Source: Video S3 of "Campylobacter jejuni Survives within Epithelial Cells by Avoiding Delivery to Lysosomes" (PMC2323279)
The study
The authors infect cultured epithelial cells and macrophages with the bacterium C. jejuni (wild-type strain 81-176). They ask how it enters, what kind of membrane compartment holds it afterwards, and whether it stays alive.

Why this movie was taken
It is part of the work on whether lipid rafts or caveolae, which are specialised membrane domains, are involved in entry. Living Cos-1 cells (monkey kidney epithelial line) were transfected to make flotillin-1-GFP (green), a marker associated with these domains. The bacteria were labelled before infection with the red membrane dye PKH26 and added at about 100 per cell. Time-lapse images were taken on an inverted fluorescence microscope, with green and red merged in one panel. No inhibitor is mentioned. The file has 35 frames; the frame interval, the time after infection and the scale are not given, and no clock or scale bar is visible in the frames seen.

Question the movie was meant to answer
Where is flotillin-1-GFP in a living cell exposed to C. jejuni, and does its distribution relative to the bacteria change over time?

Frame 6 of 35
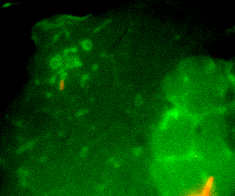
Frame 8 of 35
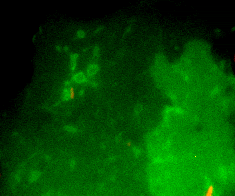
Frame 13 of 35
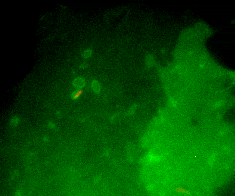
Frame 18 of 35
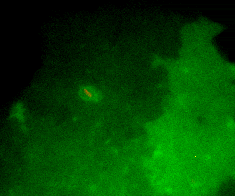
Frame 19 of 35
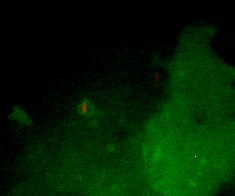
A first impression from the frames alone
Empty flotillin-1 vacuoles sit side by side without merging, then disappear into the compartment that holds the bacterium. Seen: two rimmed compartments without PKH26 stay neighbours, at times almost touching, through frames 10 to 16. The first becomes the rod's compartment by frame 14. The second closes in and is no longer separate in frame 18, when the rim around the rod is wider, and the smaller satellites are also gone. Inference: the bacterial compartment may be more fusogenic than its neighbours, or may act as a sink for local flotillin-1 membrane. In one cell this could also be the ordinary timing of endosome coalescence. The selectivity is not explained by the background.

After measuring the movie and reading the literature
Empty vesicles merge into the bacterium's compartment
In one cell, two empty membrane bubbles beside a freshly swallowed Campylobacter probably merged one after the other into the bubble holding the bacterium, which the authors already state, but the movie cannot show that bubbles prefer the bacterium's compartment to one another.

The test that the preference claim needs, merger rate per docked contact for empty-empty and empty-bacterial pairs, cannot be run on this movie. The empty-empty group holds none or one docked frame. Volume imaging and content mixing, needed to prove fusion, are also missing.

What is seen comes from one cell and one bacterium. Two ringed compartments without labelled bacterium sit near each other in frames 9-13, with a gap between their rims. The rod already has a small elongated flotillin-1 rim of its own. This docks on the first ring in frame 13, and in frame 14 one rim surrounds the rod. The first reader's account therefore needs a correction: two compartments merge, and from frame 14 there is one empty neighbour, not two. The second ring touches the bacterial vacuole in frame 14, parts, touches again in frame 17 with a satellite pressed on it, and in frame 18 there is one body. The rod's compartment widens from 151 to 272 px and is rounder at 209 px in frame 20. The second ring does not come back through frame 22.

Several measurements weaken this. Signal fell by a third after the first merger. The widening after the second is less than the sum of the parts and is gone by frame 28. Frame 18 keeps a bright internal ridge, so merger may not have been complete. The agreement of summed signal rules out large loss from focus at that step, but overlap would give it too. Away from the cluster, 15 of 31 spot-steps also end without a near successor, so disappearance by itself says little. I put merger at about 85% for the first ring and 70% for the second. The smallest satellite has no seen route into the vacuole.

The preference reading is not supported. The pairs with the bacterial vacuole were docked in 3 frames and merged twice; in frame 14 they docked and parted. The empty pair was not docked in any of 6 frames. The brightness change at 18->19 comes after the event.

The source states that some flotillin-1 vesicles devoid of bacteria fused with the nascent vacuole, citing this movie. Figs 7, 9, S6 and S7 add no fusion data. No other movie is an independent test. Fusion of macropinosomes with phagosomes and with each other is known elsewhere. Ordinary coalescence suffices. Verdict: partly confirmed, preference not supported, core event already in the source.

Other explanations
1. The bacterial vacuole is more fusogenic (first reader). The needed test, merger rate per docked contact for both classes, cannot be run here. Docked frames (gap 0.5 or more): CCV pairs 3 (frames 13, 14, 17) with 2 mergers; V1-V2 0 of 6; V2-S 1 (frame 17), outcome unresolved. The comparison group is therefore 0 or 1 contacts. For: 2 mergers against none seen between V1 and V2. Against: V1-V2 were not docked; CCV-V2 docked in 14 and parted; S may have merged with V2 first; empty rims are also lost in the crowded cluster of frames 5-8. Illustrative looser codings give one-sided p = 0.12-0.35. About 5%; untested rather than excluded.

2. Overlap or leaving focus instead of fusion. For: wide-field single plane; signal sum cannot tell it from fusion; frame 18 ridge; base rate of vanishing 15 of 31. Against: docking first, widening and rounding, no return through frame 22. About 25% for V2, 12% for V1; even for s2.

3. Display change. Against: it follows the event. About 1%.

4. Sink for flotillin membrane without whole-compartment merger. For: satellites shrink. Against: whole rims are lost and the rod's body widens. About 3%.

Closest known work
Nearest: PMC2323279 (source, opened), which states the same event for the same movie. Left as new: only the order of events in this one cell (docking, temporary parting, brief widening) and that two empties did not merge with each other; neither is a finding.

PMC13143211 (opened): Dictyostelium phagosomes cluster and fuse with early macropinosomes, PIKfyve-dependent, bacteria-containing phagosomes included; macropinosomes also fuse with one another. Same: empties dock on and enter the microbe's vacuole. Differs: organism, marker, content dye used.

PMC7485983 (opened): reports that macropinosomes formed during Salmonella infection can fuse with the early entry compartment, while no such fusion was detected for Shigella. Differs: species and entry mode. The primary Salmonella paper was not found by search and not opened.

PMC4868309 (opened): Shigella macropinosomes contact but do not fuse with the vacuole.

PMC4973667 (opened): fusion among macropinosomes, virus-containing ones included.

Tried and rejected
S4 as a repeat: rejected, same movie. Display change as cause: rejected. Rate comparison: uninformative; codings in a check are hand-set. Signal or area sum as proof of fusion: withdrawn, since overlap conserves signal and the exact area match (331 and 332 px) depends on threshold (479 to 395 at threshold 10; 277 to 285 at 22). Disappearance as proof of merger: weak, 15 of 31 control spot-steps also lack a successor. Looking for an open single lumen in frame 18: came out against a completed merger at that frame (internal ridge). Tracking rims in frames 5-8: not possible, movement is comparable to spacing.

